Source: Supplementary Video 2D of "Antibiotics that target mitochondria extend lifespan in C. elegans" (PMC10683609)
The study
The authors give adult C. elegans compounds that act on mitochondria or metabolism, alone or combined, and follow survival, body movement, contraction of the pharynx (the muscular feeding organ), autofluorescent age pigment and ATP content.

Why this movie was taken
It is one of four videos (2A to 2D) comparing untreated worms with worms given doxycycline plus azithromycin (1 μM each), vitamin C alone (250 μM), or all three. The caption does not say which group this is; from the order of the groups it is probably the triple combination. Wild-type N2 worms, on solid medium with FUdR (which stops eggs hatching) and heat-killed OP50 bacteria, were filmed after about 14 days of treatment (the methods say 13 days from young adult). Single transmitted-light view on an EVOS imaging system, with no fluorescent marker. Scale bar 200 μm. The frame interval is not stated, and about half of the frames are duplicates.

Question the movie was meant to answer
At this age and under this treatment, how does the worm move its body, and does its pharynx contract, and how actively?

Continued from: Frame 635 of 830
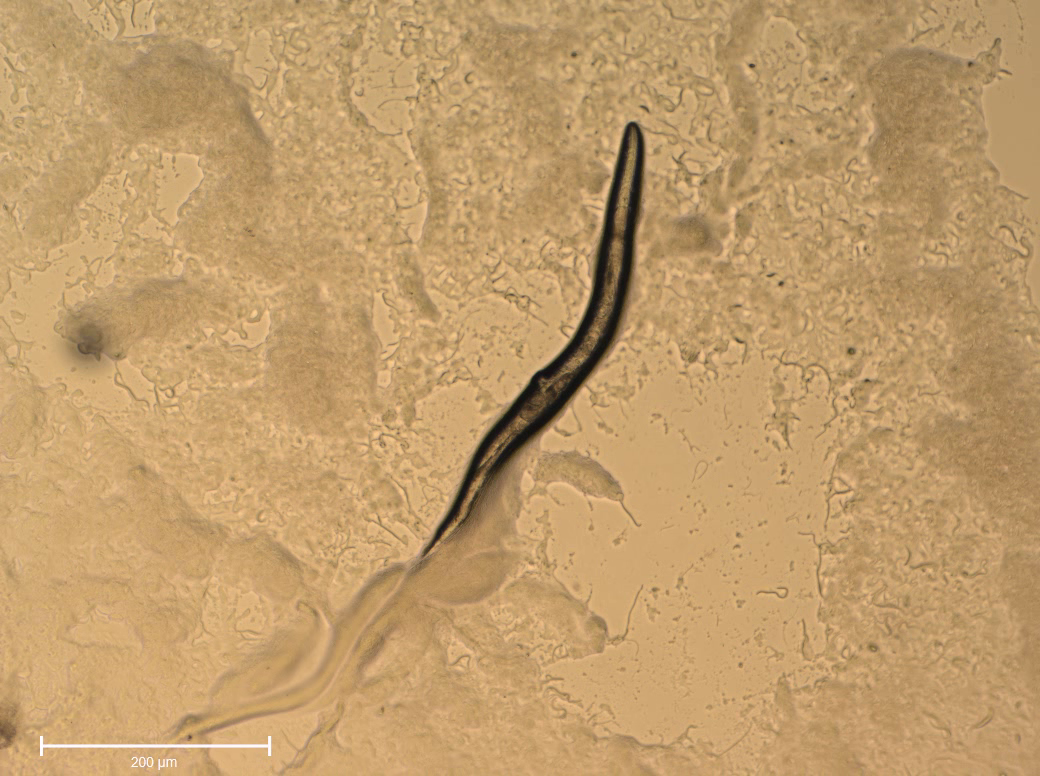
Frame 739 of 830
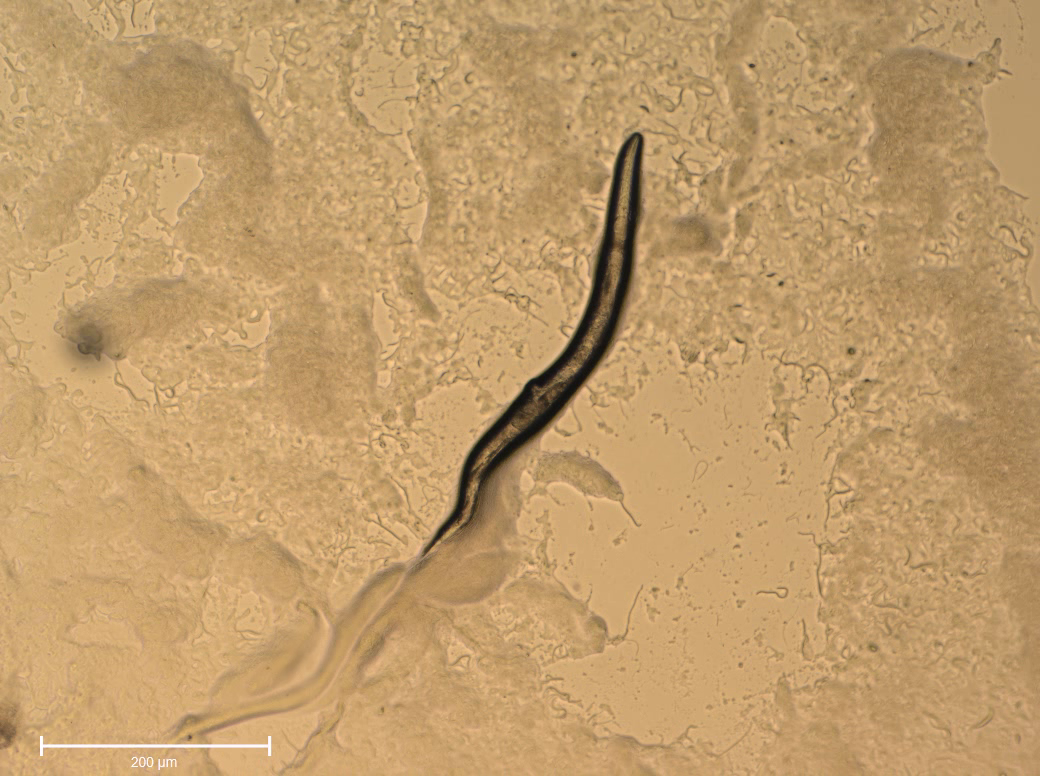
The worm's rear body shortens abruptly along its length and then relaxes, which is probably the posterior body contraction that opens a defecation cycle. Between about frames 653 and 680 the tail is drawn roughly 17 µm headward while the vulva bump, neck crossband and nose are pulled 7–9 µm tailward. The stretch from vulva to tail falls from about 170 to 146 µm, stays short until about 707, then lengthens again. Both ends converge and the rear does not bend at first, so dorsal and ventral muscle must shorten together. Crawling, which alternates the two sides, would not do this, and neither would a tail stuck in the food.

In other work, a calcium wave in the posterior intestine releases protons that contract the overlying body-wall muscle directly, without motor neurons (PMC9120479). An ageing gut pacemaker would thus be acting on muscle behind the vulva, which can clearly still generate force.

As the rear relaxes, it develops a dorsal-concave bend (taking the bump side as ventral) with an opposite curve nearer the tail. In other worms this contraction relaxes unevenly between dorsal and ventral sides and leaves just such a bend (PMC4657007); friction on the returning tail could add to it. The head makes small alternating swings throughout, and the grinder keeps stroking about every 4.8 frames.

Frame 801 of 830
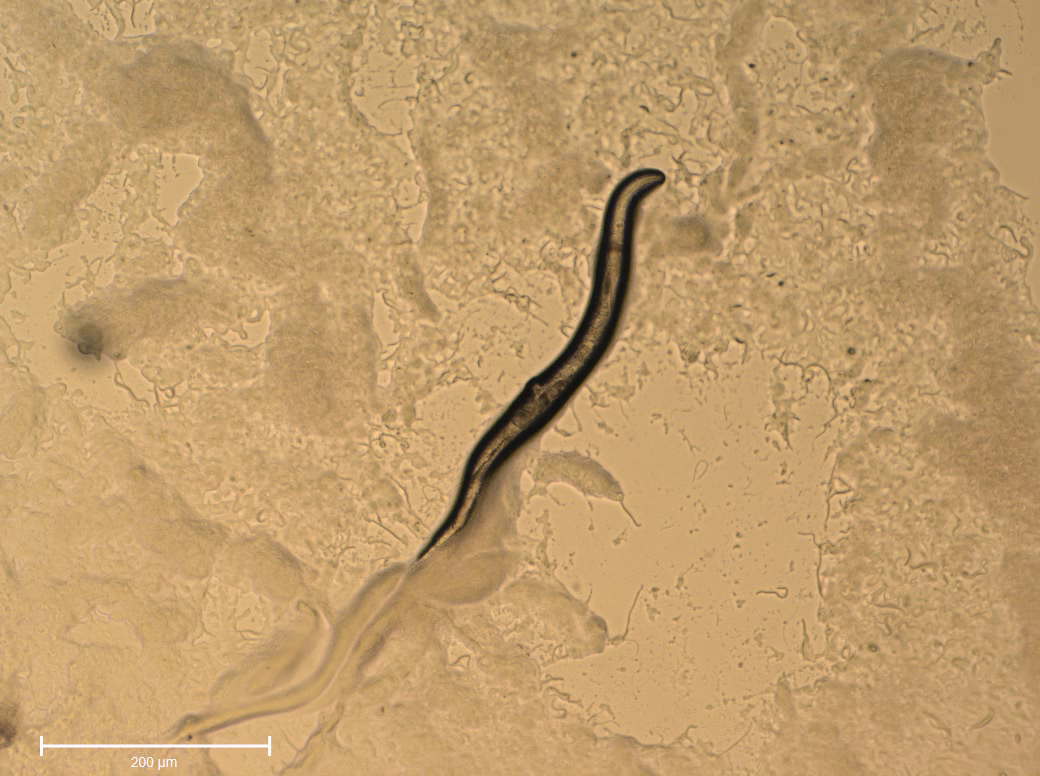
The worm now shortens its front body, which after the earlier rear contraction fits the anterior body contraction of the defecation program. From about frame 755 to 790 the nose-to-vulva length falls from roughly 258 to 234 µm, almost all of it ahead of the neck crossband, while the vulva stays nearly fixed and the nose is drawn back. The terminal bulb is driven backward against the intestine, so the grinder's distance from the crossband drops from about 30 to 17 µm. In other work the GABAergic neuron AVL helps trigger this step, and AVL and DVB fire as it happens to drive expulsion (PMC9120479, PMC4657007). The peak comes about 100 frames after that of the rear contraction. No expelled material is visible at the tail, so expulsion is not shown.

Late in this contraction the head curls into another deep dorsal hook (taking the bump side as ventral), which sharpens until the end of the interval. Dorsal head muscle probably adds a one-sided pull to the two-sided shortening.

The tail meanwhile slides a further 7 µm back as the rear finishes relaxing. Its fold shallows mostly in place, with no wave passing headward, so no full reversal follows.

Grinder strokes remain visible even at the height of the contraction, though they look a little more widely spaced.

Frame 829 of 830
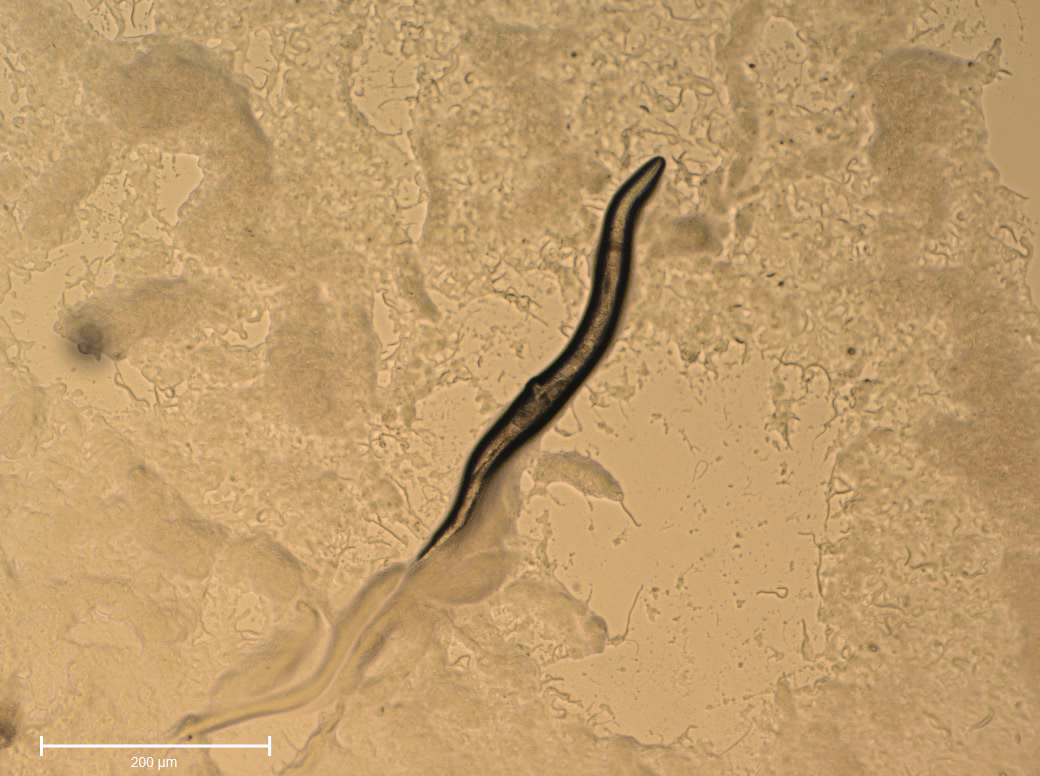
The worm relaxes its front body and releases its last deep dorsal hook (taking the bump side as ventral). The hook tightens very slightly at first, then swings open as the nose comes to point obliquely forward. Dorsal head muscle is probably relaxing while ventral muscle shortens, though elastic recoil of the cuticle could contribute.

The nose-to-vulva length recovers from about 237 to 245 µm, still short of its value before the contraction, and the terminal bulb eases forward from the intestine. The anterior contraction is therefore subsiding but not finished. The neck crossband, vulva bump and tail stay essentially in place, so the recovery is taken up by the head alone, and no reversal or forward crawl follows.

The grinder strokes on to the end of the movie. Across it, this aged worm pumps steadily, bends its head often and to varied depth, and shortens first its rear and then its front as in a defecation cycle, but makes only small forward and backward slips without sustained crawling. Its rear muscle can plainly contract, so a trunk that is paused or poorly driven is more likely than one too weak to move. One worm cannot show a treatment effect.

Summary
In *C. elegans*, head motor neurons bend the neck by alternating dorsal and ventral muscle, ventral-cord neurons drive the trunk waves of crawling, the pharynx pumps under its own nervous system, and an intestinal pacemaker triggers defecation. In this aged worm all but the crawling waves were clearly active. Times are frame numbers, because the interval is unknown.

The grinder stroked from start to end, about once per 4.8–5.5 frames. Taking the bump as the vulva, the head swung both ways up to 239, hooked deeply to the dorsal side (deepest near 415), straightened, made small swings from about 541 to 755, and hooked again near 805. The trunk only shuttled: roughly 16 µm tailward by 239, 23 µm headward by 449, then tailward again, ending about 14 µm behind its start by the scale bar. Headward slips accompanied hooking and tailward slips often accompanied straightening, so the neck probably moves a compliant trunk.

From 653 the rear shortened by about 15% and relaxed into a bend; from 755 the front shortened by about 9%. This order fits the posterior and anterior body contractions of one defecation cycle. Expulsion was not seen.

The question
Answered for this worm, without an absolute rate. It bends its head repeatedly but shifts its trunk by only tens of micrometres and never sustains a crawling wave. The worm in video 2A, filmed the same way and probably untreated, crawls, reverses and turns, so the setup allows it.

The pharynx does contract: terminal-bulb strokes are regular, continue during head bends and defecation contractions, and show no long pause. Opening of the front pharynx is not resolved, so how much food is taken in is unknown. About 20 strokes fit between the two contraction peaks. If that gap lasted 4.5 s, as in other wild-type worms (PMC4657007), the worm pumped four to five times per second, brisk for its age; another study gives about 2.5 s (PMC9120479), so this is only a guess. One worm in an unconfirmed group gives no treatment effect.

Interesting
1. Pumping is steady while the trunk barely travels. Pharyngeal muscle and its nervous system may outlast locomotor drive, or the worm may simply be dwelling and feeding. The dissociation is clear, its cause unknown. Touch the worm to test whether it can crawl, and count grinder strokes with a known frame interval in many worms per group.

2. The rear shortens, relaxes into a bend, and the front shortens about 100 frames later. A defecation cycle is very likely from the order and the two-sided shortening. It shows that rear muscle can contract strongly when the gut drives it, which makes failing trunk drive or a behavioural pause likelier than failing muscle. Film several cycles to time them and score expulsion, with calcium imaging in intestine and motor neurons.

3. Deep head bends all go to the presumed dorsal side. This could reflect uneven SMD or RMD drive, unequal muscle ageing, or posture. The bias is moderately certain here, but its generality is unknown. Score bend angles in many worms, confirming the vulva side and repeating after they crawl away and resettle.

